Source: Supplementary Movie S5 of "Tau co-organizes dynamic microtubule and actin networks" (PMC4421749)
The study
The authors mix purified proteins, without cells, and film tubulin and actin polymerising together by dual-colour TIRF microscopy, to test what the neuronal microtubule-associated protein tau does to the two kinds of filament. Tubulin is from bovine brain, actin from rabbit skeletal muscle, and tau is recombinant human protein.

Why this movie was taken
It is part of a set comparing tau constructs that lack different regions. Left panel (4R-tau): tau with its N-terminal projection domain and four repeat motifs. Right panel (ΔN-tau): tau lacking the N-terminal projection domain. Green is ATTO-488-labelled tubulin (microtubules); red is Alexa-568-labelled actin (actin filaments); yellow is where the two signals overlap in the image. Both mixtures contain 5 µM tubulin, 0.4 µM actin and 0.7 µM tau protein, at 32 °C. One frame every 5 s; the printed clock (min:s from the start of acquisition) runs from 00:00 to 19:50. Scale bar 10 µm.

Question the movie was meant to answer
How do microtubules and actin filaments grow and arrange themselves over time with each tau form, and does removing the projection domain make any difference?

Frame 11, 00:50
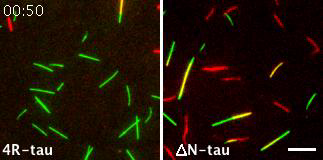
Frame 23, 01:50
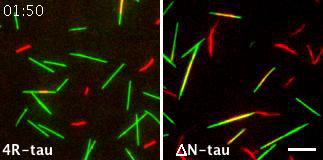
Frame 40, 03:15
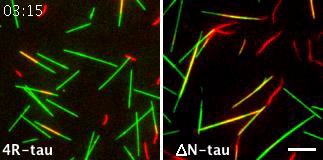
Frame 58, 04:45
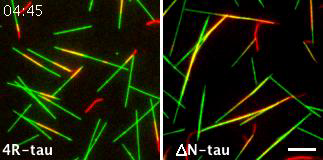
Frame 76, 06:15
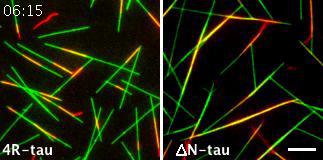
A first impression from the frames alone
Microtubule signal advances along curved, splayed actin and straightens and gathers it. Seen: a microtubule tip meets a splayed actin bundle around 02:50, microtubule signal then covers its curved tail over about a minute, the splayed ends gather and the composite becomes much straighter by 04:30. Inference: weak tau links along the actin guide the growing tip while the much stiffer microtubule pays the bending cost and imposes its shape on the actin. Guidance would therefore be mutual: actin sets direction, microtubule sets straightness. Sliding of an already assembled microtubule is an alternative.

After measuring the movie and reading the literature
Growing microtubule straightens tau-linked actin bundle: already reported
When a stiff microtubule grows onto a floppy, curved actin bundle, the bundle comes to lie straight along it; this is real in the film, but the source paper already describes and measures it, together with the reverse case where thick actin bundles bend microtubules.

The event is real, but it is the paper's own result. In the ΔN-tau panel a short microtubule grows up and to the right, and at about 02:45 its tip overlaps a loose actin bundle whose free end splays into arms. Over the next 80 s the part of the bundle carrying microtubule signal rises from 5% to 71%, and its bow falls from 2.4 to 0.7 µm. Behind the tip, actin lies close to the microtubule's line; ahead of it, bare actin is turned by 13 to 40 degrees. The microtubule's own heading changes by only about 2 to 7 degrees. So the microtubule does not travel round the actin curve: the actin is drawn onto the microtubule's line. Both ends of the microtubule move apart and its length doubles, which argues for growth.

In all 3 of the 3 bent actin tails I noted in this panel, the end state was straight, but only one was measured. In 2 of the 3 the far end had meanwhile joined another filament composite, so tension between two attachments may help. The arms also closed in about 10 s, when only 20-33% of the bundle was covered, which looks like tau bundling actin ahead of the tip. The small curved composite is a poor example: it carried actin along most of its length from the first frame.

The behaviour repeats in Movie S4: part B shows a hooked actin tail taken up by a straight growing microtubule, part C a microtubule first bent along curved actin and later straight. With fascin, 1R-tau and 0R-tau, actin hardly co-aligns. Pooled curvatures mostly agree, but not in S4C, and selection of straight overlaps weakens them.

What is seen is alignment and straightening. That tau links the two and that the stiffer microtubule makes the actin bend is inferred; speckled tubulin and anchored actin would be needed and were not available. That actin steers the microtubule is not shown by the measured event, though Movie S4C and Figure 2d,e show it.

The source paper states both halves: straightening of curved actin by the ends of growing microtubules, lower actin curvature with tau (Figure 2f), and thick actin bundles that deform microtubules. All four figures were viewed. The nearest other paper opened, on anillin, describes actin carried by growing tips. What remains is the order of arm closure and coverage in one event, too little to carry a finding.

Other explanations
1. Arms gathered by tau-driven actin-actin bundling rather than by the microtubule. For: bare width halves at f40-42 with 20-33% covered; tau bundles actin without microtubules (Fig. 1f). Against: does not place the bundle on the microtubule line. About 65% as main cause of the gathering only.
2. Tension between two attachments. For: far end joined in 2 of 3 events; in the event at f56-105 the actin bridging to the upper composite straightens between two attachments, with little visible green on it; in the measured event sagitta falls most as the junction forms. Against: actin behind the tip is aligned before that; S4B far end looks free. About 45% as a contributor, 15% as sole cause.
3. Thermal fluctuation fixed by capture. For: bundle straight when bare at f26-28. Compatible with the main explanation.
4. Sliding of an assembled microtubule. Against: ends separate, length doubles, no motor in the mix. Sliding or annealing of a second overlapping microtubule not excluded. About 7%.
5. Small composite straightens simply because short microtubules straighten as they lengthen. For: bare 4R-panel microtubules go from 18.5° median turn at 2-4 µm to 2.8° at 9-14 µm. Against: in ΔN, actin-bound ones turn more than bare ones at equal length (22.8 vs 10.9° at 6-9 µm; 10.1 vs 1.7° at 9-14 µm), few objects, repeated frames. About 60% for that object.
6. Codec, drift or focus artefact: about 2%.

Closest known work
PMC4421749 (source paper, opened) is the nearest: same straightening, and the reverse bending, with full tau, with actin curvature quantified. What is left as new is only the order of arm closure and coverage in one ΔN-tau event.
PMC12402178 (anillin, passages opened): growing microtubule tips transport actin, actin slides on the lattice, crossing microtubules zip together; different protein; passages read do not describe straightening of curved actin bundles.
PMC5719408 (tau-actin structure, passages opened): tau bundles actin and crosslinks it to microtubules; no growing-tip event in the passages read.
PMC6831992 (Gas2L1) and PMC12084551 (GAS2): search entries only, not opened; other actin-microtubule linkers. PMC8931237 (Alkemade 2022, cited) could not be opened.

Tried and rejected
Tip bending along the actin curve: rejected for the measured event. Small composite as a tip advancing along curved actin: rejected. Whole-panel curvature as proof of straightening: kept as weak support only, because overlap selects straight actin; the S4C value (15.5° covered, above 8.1° bare) goes the wrong way, probably because of the sharp corner there, and S4A shows little difference (7.4 vs 9.2°). Base positions after f44 and tip positions after f51 are tracing errors. Faster tip on actin (3.3 µm/min before contact, 4.6 over f35-50): one event, tracing unreliable near other filaments; the paper reports no change (1.28 vs 1.31 µm/min); not claimed. In the 4R panel a bare actin hook between two composites stays bent from about f116 to f177: not covered by microtubule, so not a counter-example, but it shows joined actin need not straighten.

